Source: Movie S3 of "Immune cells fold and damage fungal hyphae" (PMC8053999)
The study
The authors add the fungal pathogen Candida albicans to cultured macrophages of several types (mouse primary cells, mouse cell lines, human monocyte-derived cells) and follow the encounters by live imaging. C. albicans can grow as round yeast cells or as long filaments (hyphae), which begin as a short germ tube from a mother yeast cell; their length makes them hard for immune cells to take up.

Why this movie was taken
It is part of the basic description across macrophage types. Here the macrophages are the mouse line J774.1 and the fungus is live wild-type clinical isolate SC5314, added as yeast cells at a stated ratio of 3:1. No drug treatment is mentioned. Cell wall stains were avoided; the single greyscale panel looks like transmitted light, with no fluorescent marker. The clip covers about 200 min of a 4 h movie, in 200 frames (about 1 min per frame if evenly spaced; the methods give 2 min intervals, so the interval is unsure). No clock or scale bar is visible in the first and last frames.

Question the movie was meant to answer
How do the macrophages and the live fungal cells behave towards each other over time, and what happens to the position, growth and shape of the fungus?

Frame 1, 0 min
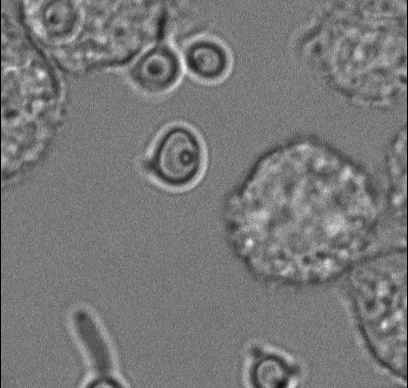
J774.1 macrophages and live Candida albicans share this dish, and each can change the other's fate. Macrophages recognise fungal wall sugars such as mannans and β-glucans through surface receptors, then push actin-driven membrane around the particle and seal it into a phagosome that acidifies and fuses with lysosomes. Candida, in warm, serum-like conditions, switches to polarised growth: secretion and wall synthesis concentrate at one tip, and a filament extends that is harder to enclose. The movie sets uptake against filament growth.

At the start, most of the fungus is still outside the phagocytes and the switch is under way but unsynchronised. One yeast near the centre carries only a small pointed bump, probably an emerging germ tube, while another, far from any macrophage, already bears a straight tube longer than a yeast is wide, so germination there did not need contact. A third yeast touches the edge of a macrophage, with a round neighbour beside it; whether it is bound or being engulfed is unclear. That macrophage also holds a round, yeast-sized body, possibly an earlier meal, though a nucleus or vacuole could look similar. The large central macrophage is rounded, granular with vesicles and ruffled at its edge, with no fungus clearly attached.

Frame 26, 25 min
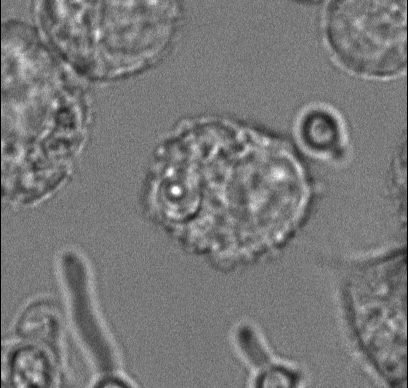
The macrophages are winning the short-range encounters, taking up yeasts before their filaments grow long. The yeast at the upper macrophage's edge was being engulfed: by 4 min it lies inside. The central macrophage crawled to the budlike germinating yeast, which hardly moved, and touched it by 8 min. By 12 min it had pushed out a broad lobe beside the fungus, probably driven by actin assembly, and by 21 min the yeast sat within its outline, presumably in a phagosome. Uptake therefore took roughly 10 min after contact. The germ tube is no longer distinguishable, so its fate is unclear.

Contact does not guarantee capture: a small yeast touched the same macrophage's other side at 12 min, yet remains outside and now bears a pointed bump, probably a germ tube. Fungi out of reach keep growing at their tips; the long filament nearly doubled, and the lower yeast's bump became a short tube.

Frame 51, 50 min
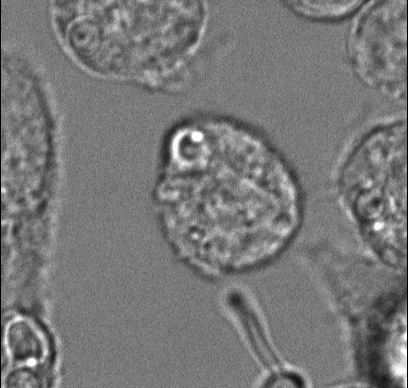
The macrophages are now capturing fungi that have already germinated, so a short germ tube is no protection. The small yeast that the central macrophage failed to take kept extending its tube, until the tip met a neighbouring macrophage advancing from the other side at about 38 min. By 42 min the free yeast was gone and a round, yeast-sized body lay inside that neighbour, so uptake probably took only a few minutes. The first macrophage's failure may reflect weak receptor engagement or a poor contact angle.

Uptake has probably not stopped the central macrophage's own yeast. At 44–45 min faint parallel lines run through the cytoplasm from the yeast's side to the opposite edge, about three yeast widths away, as a germ tube elongating inside the cell would. If so, it has grown about as fast as the free filament did earlier. No filament breaks out of the host yet.

The long filament met a different response: a macrophage spread down along it between 38 and 46 min, and by 50 min it can no longer be made out separately. It may be enclosed or merely covered; transmitted light cannot tell. The remaining free germ tube roughly doubled in length, and its tip now approaches the central macrophage without touching it.

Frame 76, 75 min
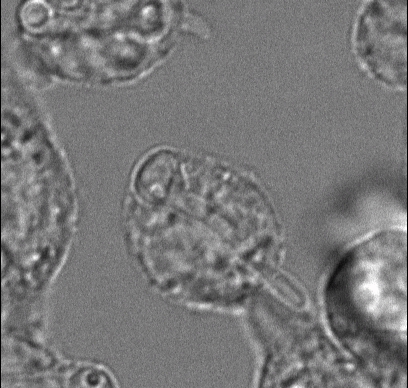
The central macrophage's yeast keeps growing a hypha inside its host and now pushes out the far side. By 54 min a small point lifts the edge opposite the yeast. At 58–61 min the macrophage is drawn out between the yeast and this point, with paired lines crossing between them. By 71 min a rod protrudes there, and at 75 min it has a smooth, rounded end like a hyphal tip. The yeast-to-tip distance rises by about 30% between 58 and 75 min, so tip growth is probably pushing the phagosome and plasma membrane outward. Whether the rod is still wrapped in membrane or has pierced it is unclear. It could be part of the other fungus, but the lines joining it to the yeast make that less likely.

The upper macrophage's edge is also pushed into a point, which lies right beside its internal yeast from about 68 min, perhaps another germ tube.

The free germ tube bent along the central macrophage's surface by 54 min. By 58 min the cytoplasm of a neighbour covers its place and abuts the central macrophage, so that neighbour probably took it up quickly, though full enclosure cannot be confirmed.

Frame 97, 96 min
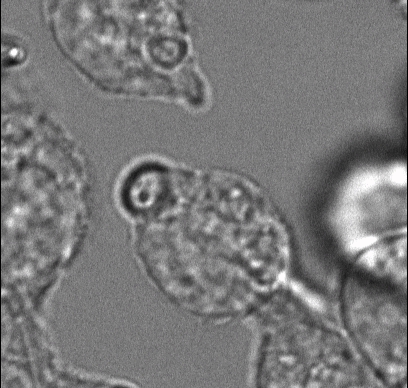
The macrophages keep moving membrane over hyphae they cannot fully enclose, and a second engulfed fungus is apparently doing the same as the first. In the upper macrophage, the point that has stood beside the internal yeast since about 68 min becomes a bare rod at 82–86 min, so this yeast probably germinated inside its host. By 89 min host cytoplasm surrounds it as a tapered sleeve. The sleeve slips back partly and returns, and is in place at 96 min.

The central macrophage is now drawn out between its yeast, bulging from one pole, and the filament at the other. Cytoplasm extends as a cone around the filament at 86–92 min, then withdraws to its base by 96 min, leaving the rod more exposed. Actin-driven spreading and retraction probably explain this cycling. The yeast and rod stay roughly in line, which supports a single fungus spanning the cell. The yeast-to-tip distance rises by about 15% to 90 min, then slips back a little as the yeast moves out of focus, so the fungus has probably tilted and its true growth cannot be read here. Both hosts keep intact outlines, with no visible lysis; whether thin membrane still covers the exposed rod is unresolved.

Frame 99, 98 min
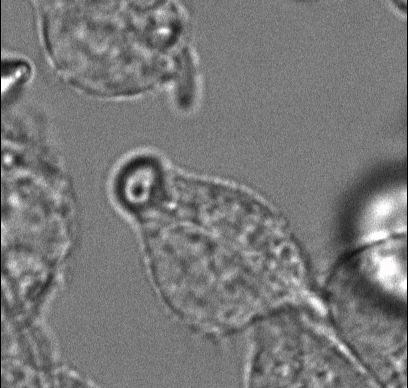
The two hosts trade places: the upper macrophage loses its cover over the hypha while the central one regains some of its own. In the upper cell, the cytoplasmic sleeve withdraws within about a minute and the cell edge rounds up, so by 98 min a smooth rod stands clear of the cell body, still joined at its base near the internal yeast. Such speed fits collapse of an actin-supported protrusion rather than hyphal growth. The yeast-to-tip distance rises about 20%, but the yeast also changes focus, so the fungus has probably tilted.

The central macrophage pushes its cone back along the rod, shortening the exposed part, while the yeast bulges from the opposite pole behind a slight neck. The hypha thus acts as a stiff strut that stretches its host. The neighbour's edge has meanwhile advanced to the rod's tip; whether it will engulf the tip is unclear. Neither host shows lysis.

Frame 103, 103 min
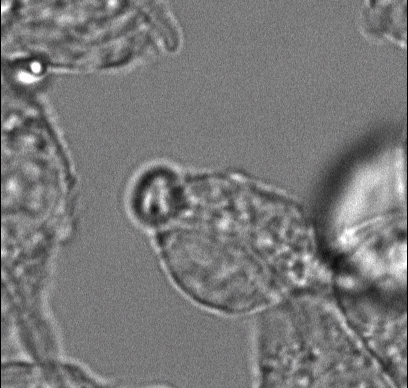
The central macrophage's hypha meets a second host while its tail end stays in the first. The projecting rod swings by roughly thirty degrees at 101–102 min as the thick, rounded neighbour closes in, while the line from yeast to tip turns by only about ten, so the outer part of the hypha has probably flexed. By 103 min its tip shows beyond the neighbour's boundary, with the two cells pressed together. The neighbour may have begun to engulf or pull the free end, although the tip may only lie above or below it. Yeast-to-tip distance shows no sustained rise, so the shift reflects host movement, not hyphal growth.

The central macrophage shortens and rounds up, with a sharper neck behind the yeast, as though its cortex were contracting around the rigid fungus. Vesicles are prominent near the rod's base, but whether they belong to the phagosome is unknown.

The upper macrophage moves out of view carrying its hypha, and its cytoplasm again covers part of the rod. A hypha-bearing host thus stays motile, and neither visibly lyses.

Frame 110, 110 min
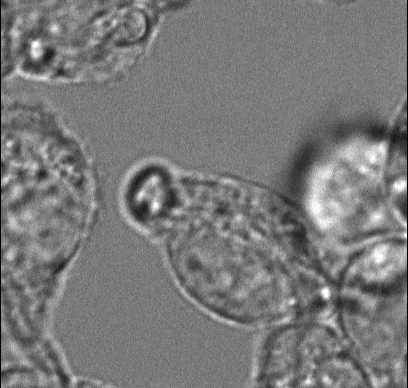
The central macrophage's fungus now seems held between cells: its yeast end stays lodged behind a neck at one pole, while the opposite pole is drawn into a taper where several macrophages meet. The yeast barely moves although the thick neighbour presses across the central cell's flank until about 108 min, then eases back slightly. Engagement of the hypha's far end would explain this, but its tip is no longer distinguishable, so I cannot say whether the neighbour engulfed it or merely overlies it. Growth therefore cannot be measured.

The upper macrophage's projecting rod is lost from view between 104 and 105 min, but from about 106 min a compact refractile spot stands out from the cell edge right beside the same yeast. It is probably the hypha seen tilted toward end-on, so this macrophage has turned its fungus rather than enclosed it.

The macrophage facing the yeast rounds its front and narrows the gap without touching it, while the lower neighbour rounds up at 110 min. No host visibly lyses.

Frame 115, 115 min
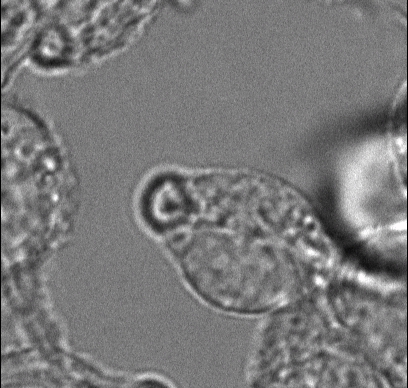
The central macrophage is pulling its outward-bulging yeast closer again, probably by cortical contraction and membrane spreading around the fungus. Between 110 and 114 min the yeast moves up to half its own width toward the cell junction, and by 115 min the neck behind it is shallower. The yeast's changing focus suggests that it also tilts or shifts in depth.

The thick neighbour starts to withdraw only after 113 min, and by 115 min it has left most of the central cell's flank without dragging the yeast or exposing a bridging rod. This weakens my suggestion that this neighbour anchors the hypha's far end; the cells at the lower junction still could. Refractile vesicles gather beside that junction by 114–115 min, but their identity is unknown.

The macrophage facing the yeast pulls back its front mainly between 112 and 114 min, so proximity to the yeast did not lead to contact. The upper macrophage keeps its yeast-sized bodies inside, while the refractile spot still stands out beside one of them. No host visibly lyses, and hyphal growth cannot be measured.

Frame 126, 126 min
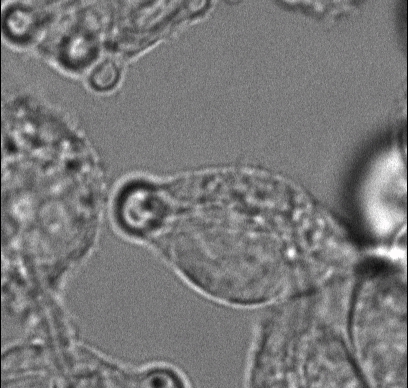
The central macrophage is being stretched again along its fungus, reversing the earlier pull toward the junction. The yeast moves outward by more than half its width, mostly at 117–122 min, while the opposite pole stays tapered among its neighbours; the yeast-to-junction distance rises by roughly a quarter, then levels off. Hyphal elongation could do this, but so could tilting or traction from neighbours, since the tip stays hidden. Faint paired lines leading inward from the yeast by 126 min are probably the base of the hypha.

The macrophage facing the yeast advances again and meets, or nearly meets, the bulge at 122 min, then a narrow gap reopens. It forms no visible cup, perhaps because the first host's membrane still covers the fungal wall and masks its ligands.

The upper macrophage shows two yeast-sized bodies and a round-tipped knob, exposed once its neighbour separates by 124 min. The knob is probably a hyphal tip or bud pushing out the edge. No host visibly lyses.

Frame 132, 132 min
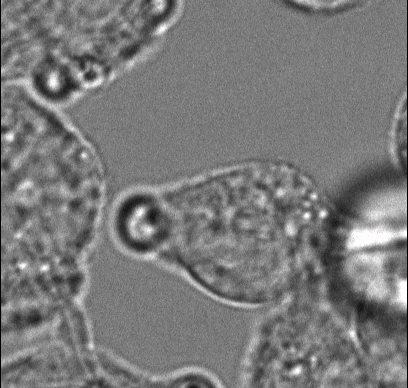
The central macrophage stops being stretched and its far pole rounds up, yet its yeast stays bulged outward behind a neck. Through 129 min that pole is still a thin cone reaching toward the cell junction. By 132 min the thick neighbour has pushed back over the junction and the cone is a broad, blunt end with bright vesicles clustered just inside. Loss of attachment followed by cortical contraction could explain this, though the neighbour may hide a remaining strand. The yeast barely shifts, so the stiff fungus probably still props up its own pole. The hyphal tip remains hidden.

Paired parallel lines cross the boundary with the lower neighbour, clearest at 128 min, and similar lines run between the macrophage facing the yeast and the cell below it. These are probably hyphae shared between phagocytes, though overlap or membrane folds remain possible.

The upper macrophage draws its knob within its outline at 128–129 min. Such speed fits re-covering or tilting of a hyphal tip, but also retraction of a membrane bleb. That cell then touches its neighbour. No host visibly lyses.

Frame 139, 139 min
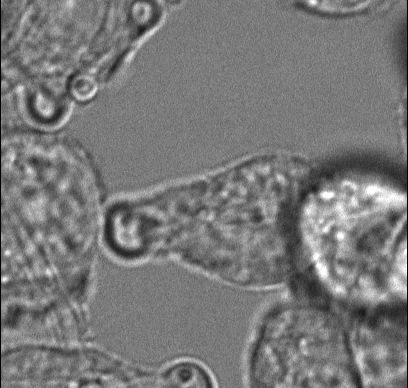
The central macrophage is stretched along its fungus again, this time until the bulging yeast end reaches the facing macrophage. The yeast moves outward by about a quarter of its width or more at 132–134 min, then holds, as the neck smooths into a long cone with faint lines fanning in from its base. The host's cortex has probably re-spread along the stiff hypha; growth alone is unlikely to be this abrupt. The facing cell touches or nearly touches the yeast, yet again forms no cup.

The thick neighbour advances over the far pole, mostly after 137 min, hiding any tip. The lower neighbour's striated bridge to that pole is clear until about 136 min and nearly lost from view by 139 min, just as the thick neighbour moves over it. It may have retracted, or it may only be covered, so a hypha there remains possible. Long straight lines running through the facing macrophage toward the cell below persist, favouring hyphae there. From about 135 min a blunt rod also begins to emerge from the facing macrophage's margin below the yeast, probably another hypha.

The upper macrophage's yeast and round knob bulge outward again, probably pushed by enclosed fungus. No host visibly lyses.

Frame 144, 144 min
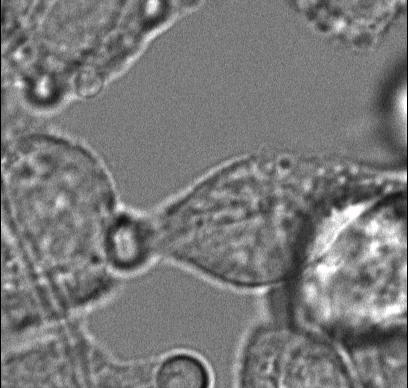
The facing macrophage now presses against the central macrophage's yeast, while its first host narrows behind it and spreads at the far pole. The facing edge advances mainly at 142–143 min and overlaps the yeast's near side by 144 min. The yeast hardly moves, so this is host spreading rather than fungal growth. It could be an early attempt at uptake, but no complete cup is visible and ownership of the membrane there is unclear.

The central macrophage extends a vesicle-rich sheet along the thick neighbour, and from 142 min its border continues as a faint line through that neighbour. The cells therefore overlap, making the detachment I suggested at 132 min less likely. The lower neighbour's bridge is back in view by 143–144 min, so it had been covered rather than lost.

The blunt rod at the facing macrophage's margin stands bare at 140–142 min; the cell then spreads beside it, leaving its end pointing toward the underside of the yeast. It is probably a hyphal tip. Long paired lines now cross clearly into the cell below, strengthening the case for hyphae spanning two hosts. The upper macrophage also re-spreads around its knob. No host visibly lyses.

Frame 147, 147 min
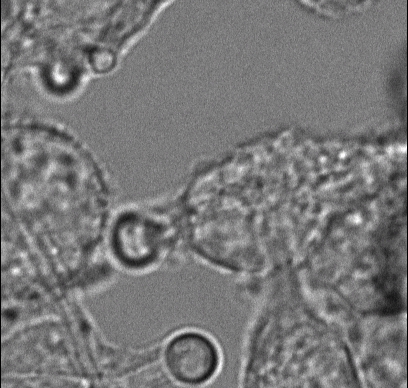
The central macrophage abruptly pulls its main cytoplasm off the yeast end of its fungus. Its body tapers smoothly to the yeast through 146 min, but a minute later the granular cytoplasm ends at a rounded front, leaving a thin, pale veil around the yeast and its newly visible pointed neck, probably the base of the hypha. Cortical contraction, or cytoplasm shifting toward the far pole, would fit this speed better than fungal growth. The veil suggests that membrane still covers the fungus.

The facing macrophage loses contact with the yeast between 146 and 147 min, so the uptake attempt I suggested has not succeeded so far. Its blunt rod still points beneath the yeast.

At the far pole, the thick neighbour backs off by 146 min, then suddenly loses its strong refractility, probably by flattening, though a focus shift may contribute. This uncovers the lower neighbour's tapered bridge, which meets the central cell's underside. A small point lifts the central cell's opposite edge roughly in line with it, perhaps the tip of a hypha that passes under or through the cell. The upper macrophage's knob and yeast bulge out more distinctly. The central cell's coarser texture might signal stress, but I see no clear lysis.

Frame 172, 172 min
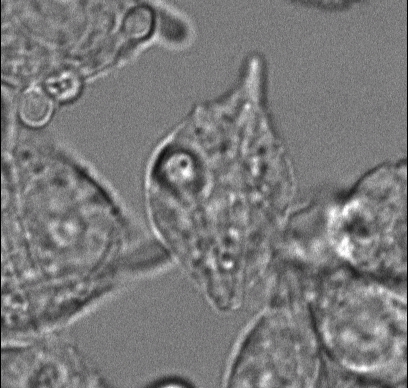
The central macrophage folds its hypha. Cytoplasm refills the veil around the yeast by 151 min, when the fungus still looks fairly straight, running from the yeast toward a long process at the opposite pole. A gap opens to the thick neighbour, which was therefore not holding the far end. At 154–157 min the process swings round and a sharp bend appears: paired lines run from the yeast's neck along the cell edge to a corner, where a second arm leads to a blunt tip. The angle between the arms closes from roughly 110° at 155 min to 80° at 158 min and 30° by 169 min, while each arm keeps its length to within about 20%. This is bending at one point, not tilting of a straight rod. Release of a distant adhesion, followed by host contraction, could drive it. By 164 min the yeast lies inside a smooth edge, and by 169 min the bend points out of the lower edge in a lined cone. Both arms together exceed the length at 98 min by about 60%, so the hypha kept growing inside its host.

A straight rod from the lower neighbour also crosses the central cell at 150–154 min and projects beyond its opposite edge, probably the germ tube taken up near 58 min. The facing macrophage touches the yeast again at 151–156 min without taking it in, and its own hypha reaches the central cell by about 164 min. The upper macrophage's yeast bears a blunt rod again from about 157 min. No host visibly lyses.

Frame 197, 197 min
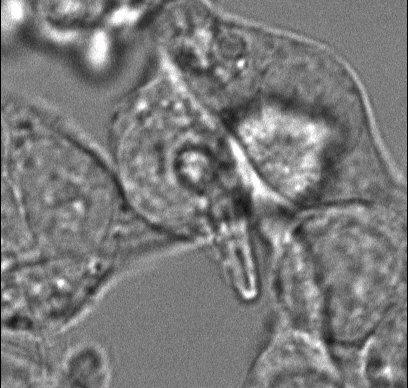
The central macrophage keeps its hypha folded and slowly tightens the fold. From 174 to 176 min the upper arm stands out as a straight, blunt rod, and the yeast's neck points toward the lower end, where paired lines converge at 180–185 min as two arms meeting at a bend would. The angle between the arms narrows from about 26° to 18° by 193 min. The yeast-to-bend and bend-to-tip distances stay within about 10%, while host cytoplasm repeatedly re-drapes around these three points, so something stiff holds them in place and tip growth is now slight. The bend was followed from its formation, which makes two separate fungi less likely. By 197 min the host has pulled back around the lower end, leaving a rod only one hypha wide with a sharp outline; the arms may overlap here, though a separate tip could look similar.

The right-hand neighbour spreads a thin lamella mainly after 180 min. It reaches the upper rod by 189 min and covers its place by 197 min, perhaps engulfing it, but overlap is possible. The same lamella covers the short rod at the upper macrophage's edge by about 191 min. The upper macrophage becomes strongly refractile from 185 min, probably by rounding up, which could reflect stress. No lysis is visible.

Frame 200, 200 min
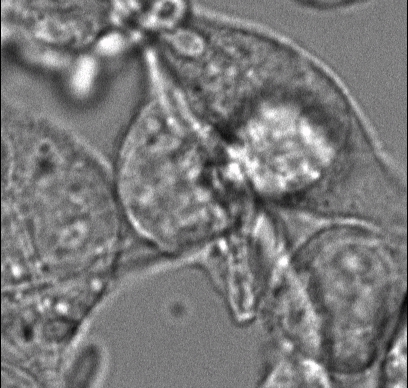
The central macrophage's yeast is drawn toward the right-hand neighbour, and the membranes of the two cells become tangled around it. By 198 min the yeast has shifted to their shared border while staying about the same distance from the lower end of the fungus. The fungus therefore probably pivots as a stiff unit rather than growing. By 199 min the yeast is no longer distinguishable, and the clean border has given way to irregular, refractile folds. Traction from the neighbour or contraction of the host could cause this. Tilting, tighter folding or handover to the neighbour are all possible, and loss of focus prevents a choice.

The host re-drapes membrane over the lower end: a tapered sleeve surrounds the bare rod at 199–200 min. Its downward shift is largely shared by nearby cells, so it is not evidence of elongation.

The upper macrophage remains strongly refractile, with blunt rods and yeast-sized bodies now visible at its edge. No clear lysis is seen; the movie ends with the fungus folded and held, but not visibly destroyed.

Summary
J774.1 macrophages engulf Candida by pushing membrane around it, while Candida counters by extending stiff, polarised hyphae, which one macrophage then folds. Yeasts and short germ tubes near macrophages were taken up within minutes to about 10 min of contact (0–50 min), while fungi out of reach kept elongating. The yeast taken up by the central macrophage by 21 min probably kept germinating inside: faint lines crossed the cell at 44–45 min, a point pushed out the opposite edge by 54 min, and a rod projected there by 71–75 min. From 86 to 147 min the host repeatedly spread cytoplasm along the fungus and withdrew it, stretching and rounding, probably through actin-driven protrusion and cortical contraction, while the yeast bulged from one pole. Neighbours pressed against both ends without clearly taking over the fungus. At 154–157 min the opposite pole swung free and the hypha bent sharply. Its two arms closed from about 110° to 30° by 169 min, and the yeast was drawn into the cell body by 164 min. The fold persisted and tightened slightly to 193 min. At 198–200 min the yeast was lost among tangled membranes. No clear lysis was seen.

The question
The movie answers largely. Macrophages approach, engulf and then keep pulling, covering, releasing and finally folding the fungus. The fungus germinates both outside cells (0 min) and probably inside them (44–96 min). Its position changes mainly with host movement: the yeast bulges outward (96–158 min) and is later drawn inside (164 min). Growth continues after uptake: the hypha lengthens from about three yeast widths at 44 min to five at 75 min and nine, summed over both arms, at 155 min. This is close to the early rate of the free filament; elongation then becomes slight (169–193 min). The shape changes from a nearly straight filament spanning the cell to a hairpin with one sharp bend about three and a half yeast widths from the yeast's centre. The lengths are projections, so tilting adds error, and by 197 min the lower end is hard to read. Fungal viability and damage cannot be judged.

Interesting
1. The hypha bent at a single point as the host's far pole came free (154–157 min). Releasing an adhesion may let contractile force close the fold. The fold is well supported, its cause uncertain. A fixed, dead filament in another movie of the same study (S7) also folds at sharp corners, so bending need not involve the fungus's own growth. In other work, actin rings around hypha-containing phagosomes are linked to folding [PMC10581180]. Test with labelled actin, myosin and adhesion proteins in 3D imaging, plus myosin inhibition and laser cutting of the adhesion.

2. The facing macrophage repeatedly touched or nearly touched the bulging yeast (122–156 min) without taking it up. Residual membrane from the first host may mask wall ligands. Failed uptake of this fungus is fairly certain; masking is a guess. Test with a membrane reporter in the first host and an impermeant wall probe added at the endpoint.

3. Hyphae seem to be shared between hosts. A straight rod from the lower neighbour crossed the central macrophage and projected beyond its far edge (150–154 min), and long paired lines ran from the facing macrophage into the cell below (144 min). Sharing could spread the load or allow transfer between cells, but a hypha may only pass beneath a cell. Test with fluorescent Candida and differently labelled macrophages in confocal stacks.

